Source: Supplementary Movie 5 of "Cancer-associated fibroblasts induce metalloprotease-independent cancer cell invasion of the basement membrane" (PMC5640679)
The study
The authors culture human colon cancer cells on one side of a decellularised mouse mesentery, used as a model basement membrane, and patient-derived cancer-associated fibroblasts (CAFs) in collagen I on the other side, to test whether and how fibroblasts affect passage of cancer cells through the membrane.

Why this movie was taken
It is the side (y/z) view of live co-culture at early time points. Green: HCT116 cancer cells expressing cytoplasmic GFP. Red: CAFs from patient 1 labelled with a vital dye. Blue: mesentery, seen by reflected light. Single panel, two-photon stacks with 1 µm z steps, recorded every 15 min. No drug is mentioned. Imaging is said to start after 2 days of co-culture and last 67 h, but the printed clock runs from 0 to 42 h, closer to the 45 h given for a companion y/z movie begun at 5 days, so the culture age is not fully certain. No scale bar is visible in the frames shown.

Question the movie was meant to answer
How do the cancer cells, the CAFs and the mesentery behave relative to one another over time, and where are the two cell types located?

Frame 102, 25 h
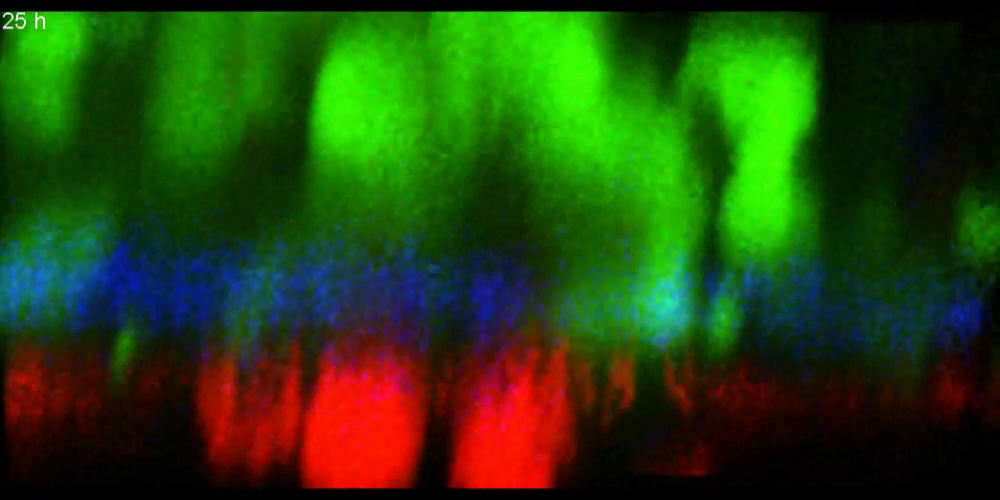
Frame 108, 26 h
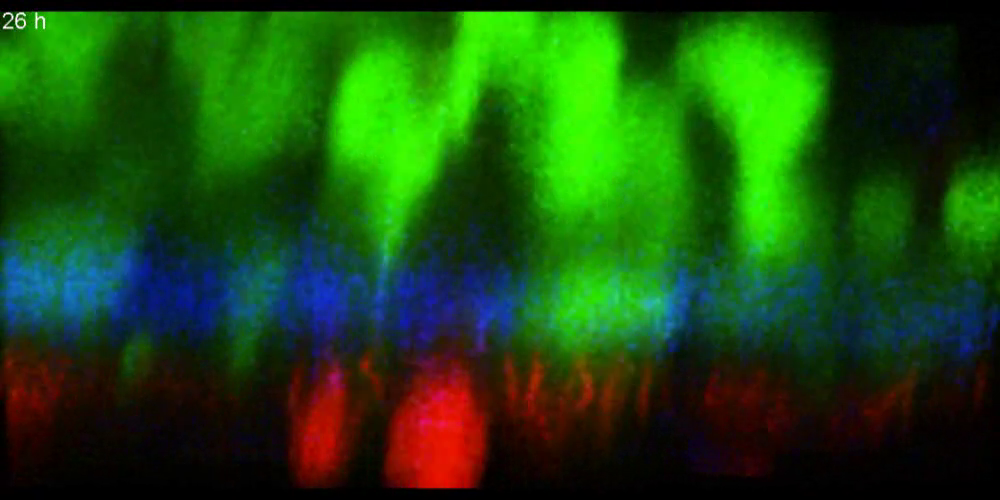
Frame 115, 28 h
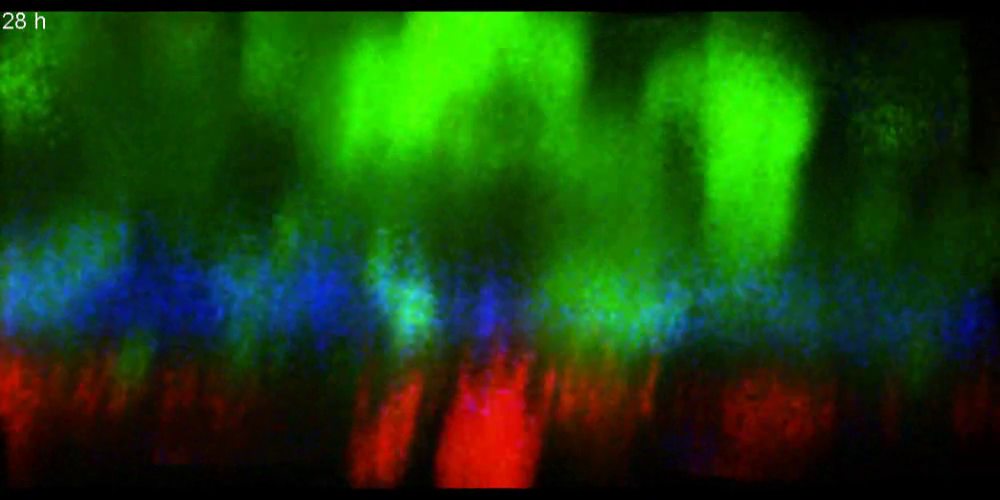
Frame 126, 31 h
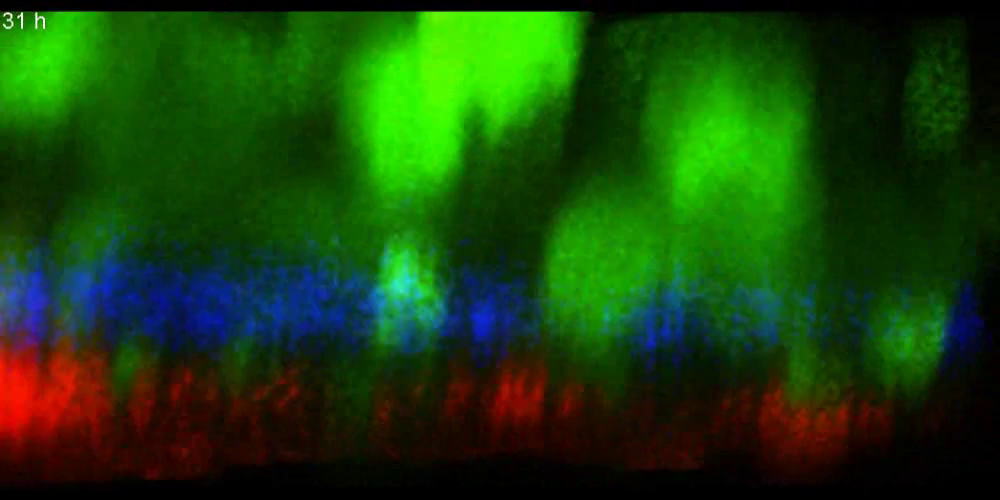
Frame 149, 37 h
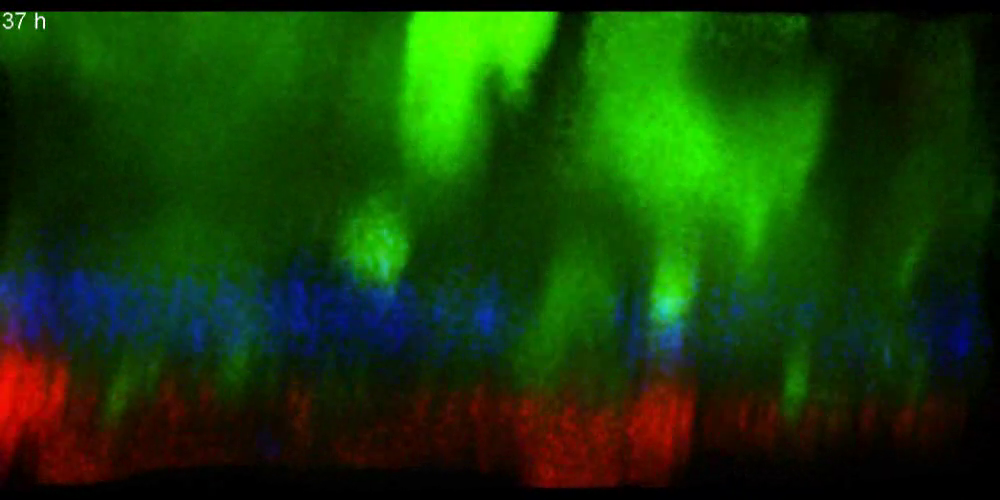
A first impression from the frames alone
A weak patch becomes a gap after cancer cytoplasm occupies it and the large CAFs have left. In the frames a broad GFP body settles in a patch already weak at the start; the large CAFs disappear from beneath by about 30 h; the patch then loses almost all reflection while GFP spans its full depth at 32-37 h. This order suggests that the cancer cell widens a site weakened earlier. Established knowledge: basement membrane can be breached by force, by digestion or both, and CAFs can soften or remodel matrix beforehand. Whether CAFs prepared this patch before recording began is not shown, and dimmer CAF material remains below.

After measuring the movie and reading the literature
One weak membrane spot dims, then partly recovers
In one place in one movie, a membrane spot that was already thin lost nearly all its light reflection for several hours after a cancer cell moved in, then partly regained it, and neither the cancer cell nor the departure of fibroblasts can be shown to be the cause.

The question was whether a cancer cell enlarges a place in the basement membrane that fibroblasts had weakened and then left. The missing tests come first: there is no 3D stack, matrix protein label, inhibitor or fibroblast-free control for this site, so neither an open hole nor its cause can be tested. The test that could be run came out against the claim: of 13 scored occasions when green cytoplasm filled a stretch of membrane, only 1 was followed by loss of more than half the reflection, and a second occupation of the same patch coincided with recovery.

What is seen is one event. The patch reflected 0.63 of the left-hand membrane at the start, 0.39 by frames 25-32 and 0.31-0.33 at frames 105-120, then 0.05 at frames 145-152. Most other stretches kept 0.83-1.20 of their earlier value, but weak stretches further right, with few cells, also fell to 0.55-0.60, so part of the loss may be general dimming. Green signal entered at about frame 105; the sharp fall came nearly 20 frames later, soon after the last bright fibroblast at the patch's edge vanished. Dim fibroblast dye always remained.

The original claim stops at frame 149. By frames 163-170 the green bodies had gone, fibroblast dye had returned, and reflection was 0.25. The darkest core closed while the outer width barely changed. Lasting widening is therefore not shown.

Correlations do not assign a cause. Reflection was negatively related to green over the whole movie (r = -0.52) but not from frame 89 (0.01), and positively related to fibroblast dye (0.67); none survives a time-shift test. Dye bleed-through is too small to explain the recovery. Shadowing is unlikely, since green bodies on the left removed almost no reflection, though depth is unknown. Tilt, drift and black-level clipping may exaggerate the fall.

In Movie 7, the only other movie that could be measured, the order was not repeated (0 of 1): the deepest gaps lie over fibroblasts. The paper reports weak regions, fibroblast preconditioning and transient gaps from day 6, and laser holes that do not widen with cancer cells alone. Supplementary Fig 8a pictures this patch and its dark break without comment; Fig 2 shows fixed matrix remodelling.

The nearest course in print is pores widened by macrophages that later recoil, which that study did not find in cancer cells. What is left as new is a single early, partly reversible loss of reflection at a weak site. A role for the cancer cell is possible but unproven.

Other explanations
1. Cancer cell widens the gap (first reader). For: GFP precedes loss; negative whole-movie correlation (-0.52). Against: 1 of 13 occupations; lag of nearly 20 frames; recovery starting during a second occupation; no late outer widening; not significant. About 8%.
2. CAF position controls the signal (tension, or CAF-side material reflecting). For: loss follows the last bright CAF; recovery accompanies CAF return and is larger in the lower half (0.30 vs 0.18); 8-frame changes r about 0.5. Against: correlation not significant under time shift (p 0.14-0.86); the paper and Movie 7 link close CAFs with opening. About 17%.
3. CAF dye bleeding into blue. Present early (blue 17-31 under saturated red), but worst-case late contribution is about 0.4 of 15.6 recovered, and about 2 of 32 before the drop. Under 5%.
4. Shadow by the green cell. For: one slice; 1.4x rise begins near cell departure. Against: GFP 126-172 bodies on the left lose almost nothing, though depth is unknown; darkness lags entry. About 10%.
5. Tilt, focus, slow out-of-slice drift, display clipping. For: membrane sinks about 110 px, blue background falls from 25 to 1, cell-poor weak windows lose about 40%. Against: the patch lost 75-83% and alone recovered. A contributor; about 15% as whole cause.

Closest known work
Nearest in course, PMC9613642 (opened at passages): macrophages widen pores in native mouse BM without proteolysis and the pores recoil elastically afterwards; it found no protease-independent programme in cancer cells. Nearest in system, PMC5640679 (opened): weak regions, CAF-remodelled BM and transient gaps, attributed to CAFs, from day 6. PMC9498339 (opened at passages): cancer cells' BM perforations expand over time, mainly by proteolysis and actin; no recovery in the passages read. PMC3448630: neutrophils enlarge low-expression regions of venular BM. PMC6581915: immune cells use pre-existing holes, some shrinking afterwards. PMC8394122, PMC8070162: abstracts only. Left as new: only that one early weak site in this co-culture dimmed and partly recovered, with a cancer cell present.

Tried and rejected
Fixed-window kymograph misled because the membrane sinks, replaced by line-following. An earlier reading of mine, that the patch follows CAF dye rather than GFP, is withdrawn: the time-shift null makes neither significant. Bleed-through as cause of recovery rejected. GFP shadow disfavoured. Gross slice jump disfavoured on the right; left-hand pattern match is weaker (0.55-0.89 away from the reference and 0.43 at the start, with lateral shifts up to 18 px). Gap detector on Movie 7 finds visible gaps but not this order. 26 near-identical frame pairs reduce independent samples. A check gave no output and was rerun as 25 and 26.

